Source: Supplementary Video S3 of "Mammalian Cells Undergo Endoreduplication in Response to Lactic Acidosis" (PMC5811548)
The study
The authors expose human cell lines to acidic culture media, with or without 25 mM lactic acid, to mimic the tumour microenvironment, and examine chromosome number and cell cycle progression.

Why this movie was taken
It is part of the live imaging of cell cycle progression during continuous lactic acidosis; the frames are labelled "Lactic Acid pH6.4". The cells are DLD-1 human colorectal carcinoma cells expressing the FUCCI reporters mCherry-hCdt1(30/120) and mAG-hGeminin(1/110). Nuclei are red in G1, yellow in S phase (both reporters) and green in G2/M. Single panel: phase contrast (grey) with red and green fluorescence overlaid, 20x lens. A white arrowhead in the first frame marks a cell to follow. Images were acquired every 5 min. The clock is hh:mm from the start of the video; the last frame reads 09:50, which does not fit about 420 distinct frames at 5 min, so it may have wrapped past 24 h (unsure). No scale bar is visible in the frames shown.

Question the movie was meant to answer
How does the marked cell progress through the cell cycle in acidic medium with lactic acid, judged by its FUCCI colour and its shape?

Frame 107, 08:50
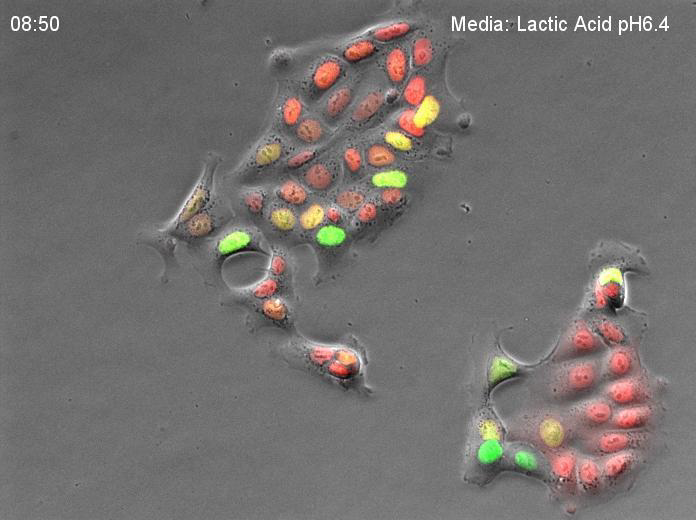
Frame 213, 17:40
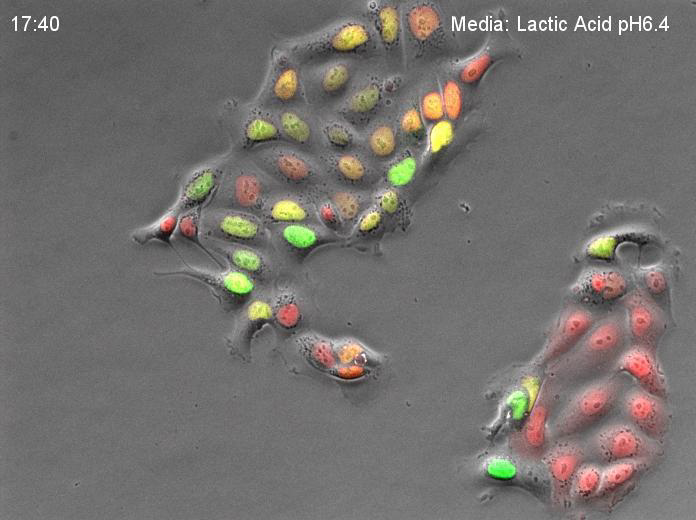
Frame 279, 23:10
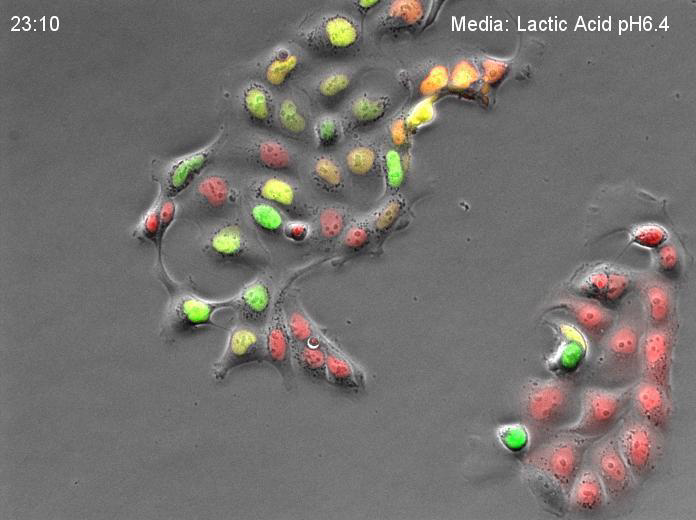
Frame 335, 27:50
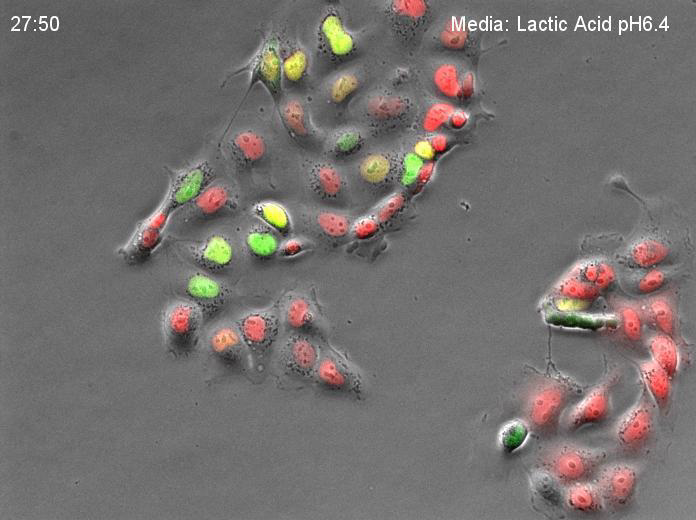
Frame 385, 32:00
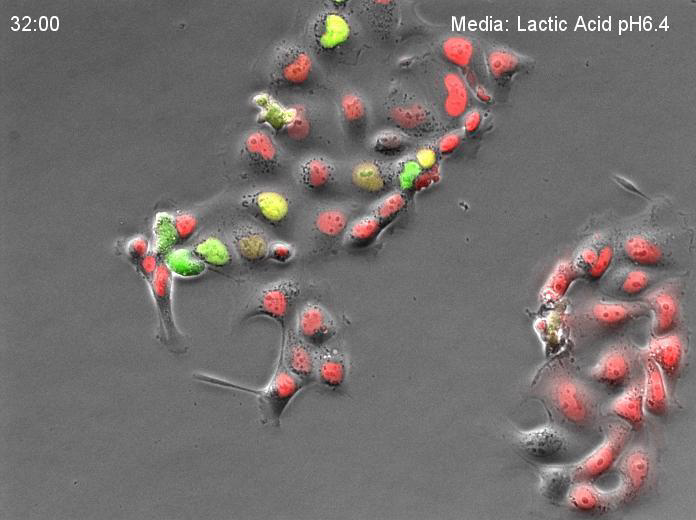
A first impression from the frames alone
Geminin is held for about 45 h and then removed in an undivided interphase nucleus. The frames show the marked nucleus with hCdt1 alone until about 07:00 and geminin-dominant from about 21:00. It loses geminin between about 48:00 and 52:00 with no rounding, reporter spread or division. Lower-sheet cells do the same at 30:40-33:10 and 40:00-41:50. FUCCI logic makes interphase APC/C-Cdh1 activation the likely cause, so the cell probably keeps replicated DNA. The unusual part is the timing: a day-long stable plateau ends in a collapse of only a few hours, and cells collapse at very different times. That looks more like a threshold being crossed than a steady decline in synthesis.

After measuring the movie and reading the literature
Acid-stressed cells clear geminin without dividing
In one field of colon cancer cells kept in acidic, lactate-rich medium, 12 tracked nuclei lost the S/G2 marker geminin without dividing, at times from 18 to 50 h, slowly at first and then faster; the source paper already reports the event.

What is untested comes first: nothing in these movies measures Cdh1, CDK activity, geminin synthesis or DNA content, so cause and ploidy are inferred. And one part of the claim failed: the marked cell has no stable day-long plateau.

DLD-1 cells sit in lactic acid medium at pH 6.4. Geminin builds up through S and G2 and is normally destroyed at mitosis. I followed the marked nucleus for 69.5 h and, because S3 is partly saturated, measured it in S2, the same field with a gentler display. Geminin appears at about 6 h, rises for most of a day, peaks near 40 h and is gone by about 53 h. Frames 10 min apart show one flat, sharp-edged nucleus throughout the final loss, whereas mitoses in the control movie are unmistakable and clear green in 15-20 min in 2 of 3 traced. So loss without division is real.

The time course is different from the claim. The cell stays above 80% for about 16 h, declines slowly, then faster; from 80% to 12% takes 8.7 h. One neighbour does show a flat day followed by a drop.

In twelve nuclei of this field, half-loss falls anywhere from 18 to 50 h. The last half of the geminin goes with a half-life of 0.83 +/- 0.20 h, with no detected link to load or waiting time, and faster than the stretch before it in 12 of 12; red does not fall. This favours destruction being switched on, probably by APC/C-Cdh1, over fading synthesis. It does not show a threshold. The full loss takes 2.3-8.7 h, so it is not uniform, and background error may exaggerate the speed-up in dim cells. Only cells with complete loss were counted.

Similar events occur in S4 and S5 (9 nuclei shown; one slower, 1.67 h) and once in the pH 7.4 control, so acid is not strictly required.

The source paper already presents what appears to be this cell as endoreduplication (Fig. 4e), counts such events and mentions a threshold for the lag, without geminin kinetics. The nearest other paper, PMC7619399, measured mitosis-free, Cdh1-dependent geminin loss over 2-8 h under replication stress, much like the full loss here. PMC12316910 describes a long G2 then collapse after DNA damage. What remains new is small: single-cell loss kinetics under lactic acidosis, in one field. Next: Cdh1 depletion, a synthesis block, a CDK2 sensor, and DNA content at the end.

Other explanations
1. Brief mitosis missed between frames (about 3%). Against: nothing at 10-min spacing in 3 of 3 cells; S1 mitoses stay visible over several 5-min frames; loss takes hours; one nucleus remains.
2. Shut-down or fading of geminin synthesis with passive turnover (about 20% as sole cause). For: 10-12 h half-life in the marked cell's early decline; speed-up may be partly a background effect in dim cells. Against: speed-up in bright cells too (tracks 1, 77, 128), and red does not fall. Not excluded; needs a synthesis block for comparison.
3. Bleaching, focus, dilution or clipping (about 2%). Against: red is steady, neighbouring debris stays green, area-integrated traces agree, unclipped S2 gives the same timing. Clipping does flatten the top in S3.
4. Dying cells (about 2%). Against: nuclei stay flat and red; the marked cell was followed to 69.5 h.
5. Abortive S phase rather than G2 exit (about 25% for dim cells, lower for the marked one). hCdt1 is never lost in the marked cell, so colour does not separate S from G2.

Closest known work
Source PMC5811548 (read in full): same cell, event and conclusion; no kinetics.
Nearest elsewhere: PMC7619399 (opened at passages). Cyclin E or aphidicolin in U2OS/RPE1: geminin degraded without mitosis, Cdh1-dependent, mean half-time about 254 min against 64 min in mitosis, total 2-8 h and highly variable. Our full 80-12% loss (2.3-8.7 h) is about the same. Only trigger, cell line and our narrower 50-12% window differ.
PMC12316910 (opened at passages): DNA damage in RPE1 FUCCI; G2 of 20.5 +/- 8 h, then p53/p21-dependent collapse to tetraploid G1.
PMC5418196 (opened at passages): etoposide in RPE; G2 decision point, then APC/C-Cdh1-dependent degradation.
LEFT AS NEW: only single-cell geminin kinetics for lactic acidosis in DLD-1, in one field.

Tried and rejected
Clipping as sole cause: rejected with S2. Missed mitosis: rejected. Decay rate depending on load or waiting time: no correlation in 12 cells, too few to exclude a weak one. Uniform loss as a whole: rejected by my own 80-50% and 80-12% values.
Other measurements against the reading: automatic S4/S5 half-lives (intensity only) were 0.48-1.13 h in 8 of the 9 shown and 1.67 h in the ninth; of the 4 listed but not shown, 0.63, 1.01, 3.55 and 0.10 h (the last probably a broken track).
Not used from the S3 list of 18: tracks 241, 508, 606 (dying or merged; 241 and 606 judged only from position, 508 from its strip) and 41, 171, 206 (not checked by eye). 53 green tracks were lost in S1, so no frequencies are claimed.
Not run: exponential-decay simulation through the pipeline. Cannot be run: Cdh1 loss, synthesis block, CDK sensor, DNA content.

